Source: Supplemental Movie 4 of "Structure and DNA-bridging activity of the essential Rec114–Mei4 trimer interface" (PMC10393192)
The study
Rec114 and Mei4 are needed to make the DNA double-strand breaks that start meiotic recombination. The authors study a minimal complex from budding yeast (S. cerevisiae), the C terminus of Rec114 with the N terminus of Mei4, called RM-TDB, purified from E. coli. They test its structure and how it interacts with DNA.

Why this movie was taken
It is part of the single-molecule experiments combining optical tweezers with scanning confocal imaging in a flow cell. No cells are filmed. Two 4.89 µm streptavidin-coated beads are held in laser traps with biotinylated phage lambda DNA tethered between them, in a channel with 20 nM RM-TDB, a mix of unlabelled and LD650-labelled protein. DNA is stained with SYTOX Orange. From the labels and text, blue/cyan is probably DNA and yellow probably LD650 protein; the colour key is not stated. Flow is on during protein imaging. One panel, 27 frames; the printed clock runs 00:00 to 01:27, probably min:s (about 3.3 s per frame). Scale bar 2 µm.

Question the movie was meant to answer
Does RM-TDB bind a DNA tether stretched between two beads, and if so where, when, and how does its signal behave over time?

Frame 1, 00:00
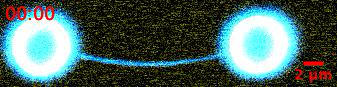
In yeast meiosis, Rec114 and Mei4 help assemble the machinery that lets Spo11 cut DNA and start recombination. In earlier work, Rec114-Mei4 formed dynamic, reversible assemblies with DNA, proposed to gather the break machinery along chromosomes (PMC13233820). RM-TDB keeps only the part where the Rec114 C terminus, as a dimer, joins the Mei4 N terminus; other work places DNA-binding surfaces there. Here the purified module meets a single lambda duplex, with no Spo11, Mer2 or chromatin, so any binding must come from the module itself. The experiment asks whether it coats the DNA evenly, loads at a few sites or builds clusters, and whether bound protein stays put, slides or leaves.

At 00:00 the DNA is intact and continuous between the beads, stained fairly evenly along its length, with no bright knot to suggest compaction. The facing bead surfaces are about 17 µm apart, close to lambda's full unstained length of about 16.5 µm, so the duplex is nearly extended, with a little extra length from intercalated dye; flow bows it to one side. No LD650 focus stands out on it. The solution carries a fine LD650 speckle, which in another movie of this study appears only once the tether enters the labelled protein, so RM-TDB is probably already around the DNA. Stable clusters have therefore not visibly formed, although sparse, brief or unlabelled binding could go undetected, especially beside the beads, where glare hides the DNA ends.

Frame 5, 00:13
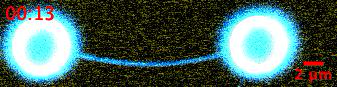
RM-TDB has not visibly accumulated on the DNA during these 13 seconds: no LD650 focus persists on the duplex. A faint trace in the LD650 channel does follow the DNA, but it is there from the first scan and does not rise, and it is about what the dye's own display leaves on DNA before any protein arrives, so it is not evidence of a coat. The duplex also keeps the same bow under flow and much the same even stain, so nothing has measurably shortened, bridged or broken it; folding much DNA into a protein cluster would use up slack and flatten the arc.

At 20 nM, complexes should meet a DNA this long often within seconds, and the speckle in the solution suggests that they are present. The delay therefore probably means that most encounters are too brief to register, or that lasting assembly must wait for several complexes to gather. Binding by too few labelled molecules to detect would look the same, so this interval does not show that RM-TDB fails to bind.

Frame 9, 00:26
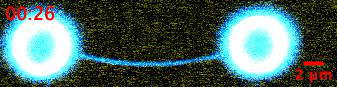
RM-TDB still has not built a detectable assembly on the DNA by 00:26. The LD650 signal gives no focus that persists on the duplex, and grains near it come and go like those in the surrounding solution. The SYTOX Orange stain stays continuous, with only frame-to-frame flicker, so bound protein has not visibly displaced the dye or gathered DNA into a knot.

The unchanged bow is a fairly sensitive test for compaction. The arc is only about one or two percent longer than a straight path, so a cluster folding in a few hundred nanometres of DNA, around a kilobase, should noticeably flatten it. Binding without folding would escape this test.

The longer lag fits a slow nucleation step, in which complexes probably dissociate before enough neighbours join them. Late protein delivery explains it less well, since the speckle of free label is as strong at the start as now.

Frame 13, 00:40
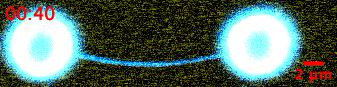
RM-TDB is loading onto the beads while the DNA between them stays free of any lasting assembly. From 00:26 to 00:40 the bright LD650 shell on each bead grows by about a quarter in area, on both beads together, while their SYTOX Orange halo keeps its size. A focus drift should change both signals, so this is more probably labelled protein collecting on the bead surface or on DNA already bound there. It shows that RM-TDB has reached the beads at either end of the tether and can accumulate nearby, so late delivery no longer explains the empty duplex well. On the duplex no LD650 focus persists, and its bow and nearly even stain are unchanged.

At 00:30 an LD650 streak one scan line thick runs beside one bead and fades over more than 10 µm toward the other; it is gone by the next scan. One line lasts only some tens of milliseconds, so a particle would have to race along the scan direction, across the flow, to draw it. A flash of light, a detector transient or a very bright labelled particle are all possible. It touches no DNA and is not a binding event.

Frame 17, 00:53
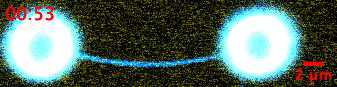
RM-TDB still has not built anything lasting on the DNA. Between 00:40 and 00:53 no LD650 focus survives from one scan to the next on the duplex, which keeps the same bow and even stain. There is no gradual rise of LD650 along the tether either, which argues against dense, steady coating, though sparse binding could be hidden by the strong DNA signal. The LD650 shell on both beads thickens slightly more until about 00:46 and then levels off, so protein is present while the duplex stays bare.

The tether's geometry may matter here. The duplex is nearly extended, with only a little extra length from bowing and probably from intercalated dye, so any cluster that reels in DNA would have to work against tension. This could itself discourage nucleation by bridging or looping. Slow nucleation and brief binding both remain possible; late protein delivery is now unlikely.

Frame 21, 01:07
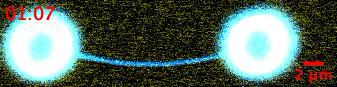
RM-TDB still leaves the duplex without a detectable assembly at 01:07. No LD650 focus persists from scan to scan; one brighter grain on the duplex at 01:03, a few micrometres from midspan, is gone in the next scan and could be noise or a brief contact. The bright grains in the SYTOX Orange stain reshuffle each time, and the bow holds, so there is no sign of DNA being folded up. The LD650 shell on the beads is steady.

After more than a minute, with labelled protein clearly present, a simple delay before nucleation becomes less convincing. Another possibility is that single contacts are weak and that lasting binding needs two duplex segments brought side by side. The complex, a Rec114 dimer joined to Mei4, could in principle touch DNA on more than one surface. A nearly extended single tether rarely offers it a second segment, and flow helps keep the duplex from folding back on itself. For this tether it is a guess, but a four-bead movie of the same study fits it: there the LD650 signal builds up where a loose strand has zipped down alongside a tether, while the other DNA arms stay almost bare.

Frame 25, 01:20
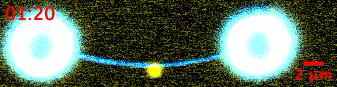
RM-TDB now appears as a large, bright LD650 focus on the duplex near midspan. It is absent at 01:17 and full size at 01:20, with no small focus growing at that site beforehand. At 20 nM, solution holds only about twelve complexes per cubic micrometre, so building such a body from single complexes within three seconds is unlikely. The DNA more probably caught a preassembled condensate or aggregate carried by flow. Many binding surfaces on one particle could hold where single contacts let go.

Its round outline, built over many scan lines, suggests it was held. Saturation inflates its roughly 1.4 µm width. The body hangs on the downstream side, overlapping DNA only at its margin. The duplex gives way with it: the tether now sits about 0.1 µm further downstream at midspan and less toward its ends, several times its earlier scan-to-scan scatter, while the beads stay put. The body is therefore probably pulling on the DNA as flow drags it, and the bow has deepened rather than flattened, so little DNA has been reeled in. One frame cannot show lasting attachment. The LD650 shell on the beads has begun to thicken again.

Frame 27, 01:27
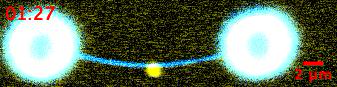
RM-TDB stays held on the DNA: the large LD650 body is at the same midspan site at 01:20, 01:23 and 01:27, moving by no more than about 0.1 µm, which is within scan-to-scan jitter. A free particle this size would diffuse a micrometre or more between scans, and flow would carry it off. The duplex also stays displaced downstream by about 0.1 µm around the body in all three scans, so the load is passed on to the DNA; this is attachment rather than a chance passage. The body neither slides measurably along the duplex nor spreads over it, so it probably grips through many contacts at once.

Its width is steady, although saturation would hide modest growth or exchange. SYTOX Orange at the contact is no stronger than along the neighbouring DNA, and the bow is slightly deeper instead of flatter, so nothing shows DNA wrapping or compaction.

Over the whole movie, RM-TDB binds the tether as one abrupt, localized assembly without visible coating. Capture of a preformed condensate or aggregate remains likeliest. Seven seconds cannot establish its long-term stability, and one event cannot show site preference.

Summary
In yeast meiosis, Rec114 and Mei4 help organise the machinery with which Spo11 cuts DNA, and in earlier work they formed dynamic assemblies with DNA (PMC13233820). Here their minimal module, RM-TDB, meets one nearly extended lambda duplex under flow, without Spo11, Mer2 or chromatin. From 00:00 to 01:17, RM-TDB builds no lasting detectable assembly on the tether: the LD650 signal forms no persistent focus or growing coat, and the DNA keeps an even SYTOX Orange stain and a steady bow. Protein is nevertheless present. Free label speckles the solution from the start, and the LD650 shell on both beads thickens, mostly from 00:26 to 00:46 and again after 01:07, while their SYTOX Orange halo does not. A one-line streak at 00:30 touches no DNA and may be a light or detector transient. At 01:20 a large LD650 body appears near midspan, already full size, and it is still there at 01:23 and 01:27. Its sudden arrival at 20 nM protein suggests that the DNA caught a preformed condensate or aggregate, held by many contacts. The body hangs downstream, and the duplex is drawn about 0.1 µm downstream with it, without shortening or breaking.

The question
Partly. RM-TDB does associate with the tether, as one large assembly near midspan, first seen at 01:20 and still there at 01:23 and 01:27. The lasting downstream displacement of the DNA supports real attachment. The body does not visibly slide, spread, shrink or leave, although saturation could hide exchange or modest growth. Frames from 00:00 to 01:17 show no lasting focus, but sparse, brief or unlabelled binding, or binding beside the glaring beads, could be missed. Late protein delivery is an unlikely cause of the delay, but one event gives no binding rate. Nor can one event followed for seven seconds establish site preference, affinity or lifetime, or prove that native complexes, rather than an aggregate, made the contact.

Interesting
1. The assembly arrives whole. In another movie of the study, a focus instead starts small and brightens over about a minute, so growth in place also seems possible. RM-TDB may cluster in solution, or on DNA elsewhere such as the beads, before meeting this tether. Moderately sure; an off-pathway aggregate is equally possible. Test: image the solution without DNA, remove aggregates by centrifugation just before imaging, scan faster, and compare DNA-binding mutants.

2. The body hangs from the DNA's margin, stays round and does not spread along the duplex. It may be gel-like or solid, or a liquid with little affinity for wetting DNA; saturation and flow drag also shape its outline. Low confidence. Test: photobleaching recovery at lower laser power, stopping or reversing flow (the DNA should spring back if drag displaces it), and raising salt.

3. The duplex gains neither a visible coat nor compaction while the beads, which are strongly stained and probably carry much DNA, gather protein. Lasting binding may need two duplex segments for RM-TDB to bridge, which a nearly extended tether rarely offers. The study's four-bead movie fits: LD650 coats arms onto which a loose strand has zipped, and other arms stay almost bare. Moderate to low confidence here, since intercalated dye might also weaken binding. Test: vary tension, offer a second strand to this tether, titrate protein, and repeat without SYTOX Orange while measuring force.

